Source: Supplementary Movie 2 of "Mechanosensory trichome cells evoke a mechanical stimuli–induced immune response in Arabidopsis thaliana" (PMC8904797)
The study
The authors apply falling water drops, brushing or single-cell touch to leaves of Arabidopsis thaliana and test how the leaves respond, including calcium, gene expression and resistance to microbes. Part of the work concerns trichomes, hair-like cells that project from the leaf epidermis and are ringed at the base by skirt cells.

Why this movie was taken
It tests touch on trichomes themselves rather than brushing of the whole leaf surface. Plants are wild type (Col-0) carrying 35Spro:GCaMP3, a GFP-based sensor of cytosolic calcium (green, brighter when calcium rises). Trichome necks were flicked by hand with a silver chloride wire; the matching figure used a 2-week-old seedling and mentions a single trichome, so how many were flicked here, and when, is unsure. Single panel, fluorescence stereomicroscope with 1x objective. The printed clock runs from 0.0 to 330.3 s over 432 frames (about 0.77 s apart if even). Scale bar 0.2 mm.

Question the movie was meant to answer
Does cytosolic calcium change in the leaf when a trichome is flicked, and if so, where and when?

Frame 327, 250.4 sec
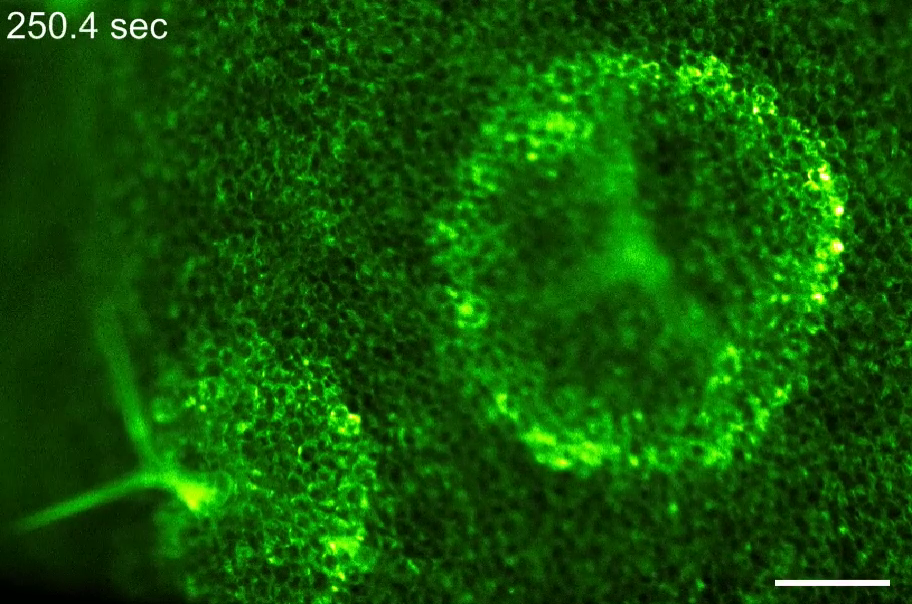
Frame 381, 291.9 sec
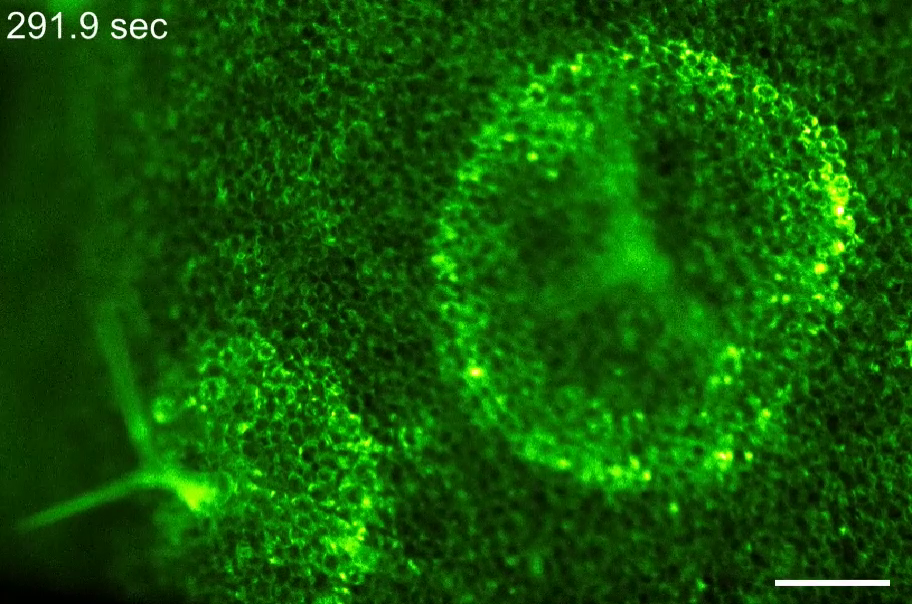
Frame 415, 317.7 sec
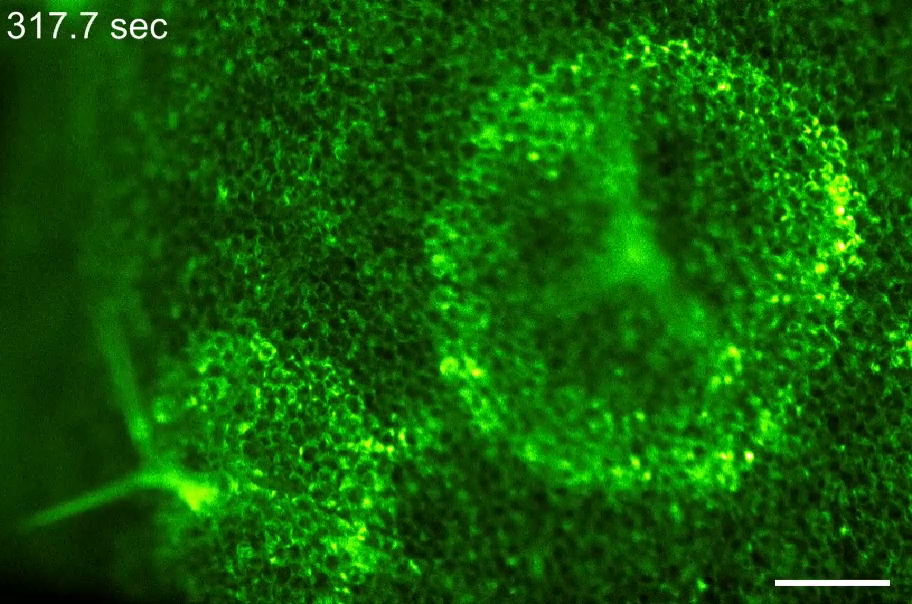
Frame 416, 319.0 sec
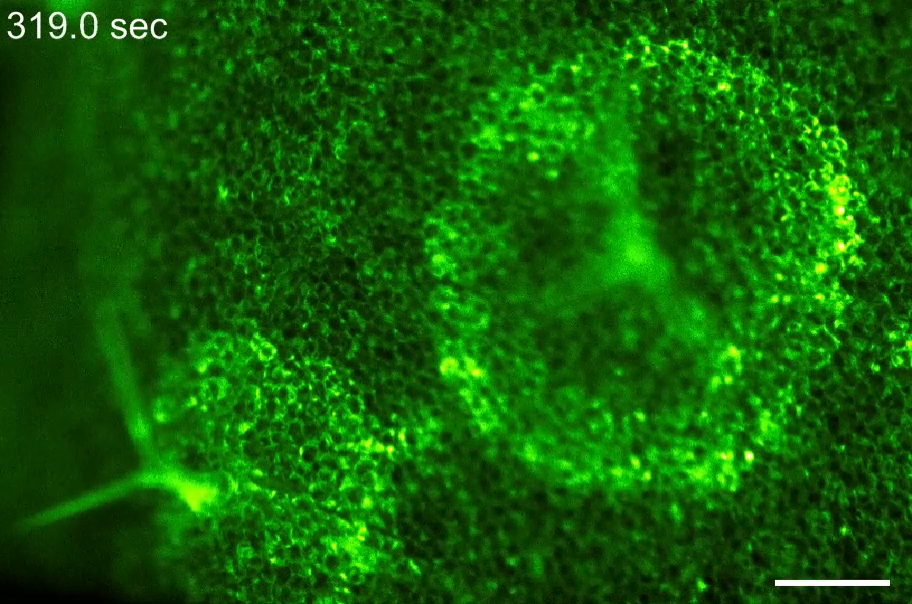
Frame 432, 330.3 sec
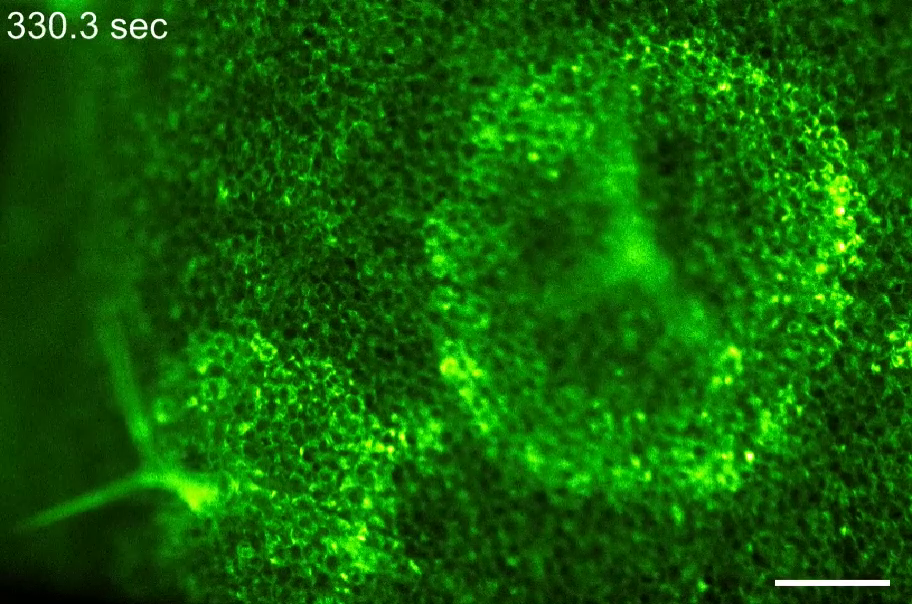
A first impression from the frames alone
The two calcium fronts recruit cells preferentially toward each other as the gap closes. Frames: from about 271 s a few cells light beyond the marginal rim, on the side nearest the central ring. They strengthen by 318 s and extend by 330 s to roughly 50 µm from the ring. Over the same period the facing arc of the central ring shows its clearest late advance: one cell rises near 285 s, and another some 45 µm farther out from about 300 s. Most of the ring elsewhere barely moves. Inference: two sub-threshold clouds of a diffusing signal may add in the gap and bring cells there to threshold. A pure cell-to-cell relay gives no obvious reason for fronts to speed up before they touch. The notes recorded the two advances separately and did not link them.

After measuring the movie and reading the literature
One touch-triggered calcium patch grows a lopsided tongue
After two leaf hairs were flicked, the calcium patch around one grew a tongue of active cells roughly toward the other, but the other ring did not clearly bulge back, so the idea that the two signals add up in the gap is not supported.

The test this claim most needs, the same hairs flicked singly and in pairs, is not in these movies. The one it could face here, whether both fronts bulge toward each other, came out against it.

Flicking trichomes sets off calcium waves that spread from each hair base. Two responses share this field: a full ring and a patch at the leaf margin. The first reader proposed that late in the movie both recruit cells toward each other, perhaps because two diffusing signals add in the gap.

Half of that is in the pixels. After correction for drift and rising background, 2 of 15 patch sectors advance 149 and 109 µm between 200 and 328 s, against 22-85 µm in the other 13. They lie 7-17 deg off the line to the partner; the sector nearest that line advances 77 µm. The other half fails. The ring's facing sectors advance 66 µm, the rest a median of 60, SD 15. The facing window ranks 8th or 13th of 36, or 5th at a stricter threshold. The ring advances all round.

The timing also differs from the report. Gap cells first rise at about 200-225 s as detached spots, pause, then rise again after 300 s as the marginal front arrives.

Could two clouds add? Fitted diffusion predicts bulges on both sides by the end. The ring falls short, and at the first lit gap cells the fitted sum is only 0.39-0.47 of threshold. The fit is crude. In favour, lit area is denser in the gap and the tongue was not fast before 200 s. Counted as clusters, though, the gap holds 1 of 8 at 225 s, and no significant excess at any time or threshold tried.

I favour a few early-firing cells joined by an irregular front (about 60%). Addition is about 18%, a hidden vein about 15%, imaging effects about 7%. The tongue is seen; its cause is untested, and it is one tongue in one leaf. Movies 1, 3, 4 and 5 cannot decide.

The paper shows only the central ring, and its plotted line and time range miss the tongue. Radial touch waves, and diffusion for wound-triggered glutamate, are published; I found nothing on converging waves in leaves. The scale bars of Fig. 4e and the movie appear to disagree about twofold, so angular comparisons are safer than absolute distances.

A deciding experiment: flick pairs at set spacings, and each hair alone, in the same leaf, and record for longer.

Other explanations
1. Two diffusing clouds add in the gap (about 18%). For: right general place; lit-area enrichment; ring's facing window 5th of 36 at threshold 2.0; the tongue speeds up only after 200 s. Against: impulse-diffusion fits (D 90 and 78 µm2/s, rms 7 and 12 µm) predict on-axis bulges on both sides by 330 s, about 35 µm on the patch and 38-50 µm on the ring. The ring's excess is about 6 µm at threshold 1.5 and about 23 µm at 2.0. At the first lit gap cells the fitted sum is 0.39-0.47 of threshold at 210-225 s and only 0.83-0.86 at 328 s. The fit is simple and its residuals are not small, so this weakens addition without excluding it. It also does not explain the detached clusters elsewhere, where the sum is 0.08-0.23.
2. A minor vein or other tissue guides the signal (about 15%). For: late signal follows veins in Movie 4. Against: no line is resolved under the tongue before the flick; focus is poor there.
3. Drift, blur or background rise (about 7%). Against: uniform drift; the tongue survives four thresholds and two normalisations. Out-of-focus blur is not excluded.
Direct wire contact is unlikely: the gap stayed near background until about 195 s.

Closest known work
Nearest: PMC9586480 (opened by passages). Wound and touch trigger radial calcium and apoplastic glutamate waves that slow with time; the wound glutamate wave fits diffusion, D = 116 µm2/s. Same: radial, slowing front. Differs: no two-source interaction in the passages read.
PMC10511701 (opened by passages): touching one trichome raises calcium around it and near the neighbouring trichome; the response is reduced in a glr triple mutant. Differs: single touches, no converging fronts.
PMC8904797 (source, opened): concentric wave; no angular or two-source analysis in the passages read.
PMC3963930 (abstract only): finite-range calcium waves after touching keratinocytes.
Searches for colliding or merging waves returned nothing on leaves.
Left as new: only one lopsided front with early detached cells, n = 1.

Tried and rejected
Drift and duplicate frames as cause. Four thresholds and two normalisations. Ranking all ring windows instead of picking the facing one. Two-source diffusion fit and its value at the lit cells. Lit-area enrichment of the gap, which did not hold up when clusters were counted. Neighbour pairs in Movie 1: too coarse, no positive control. Right-edge cells as a second gap: confounded by the off-field trichome. An earlier draft mislabelled the fastest patch sectors as lying on the axis; a check puts them 7-17 deg off it.

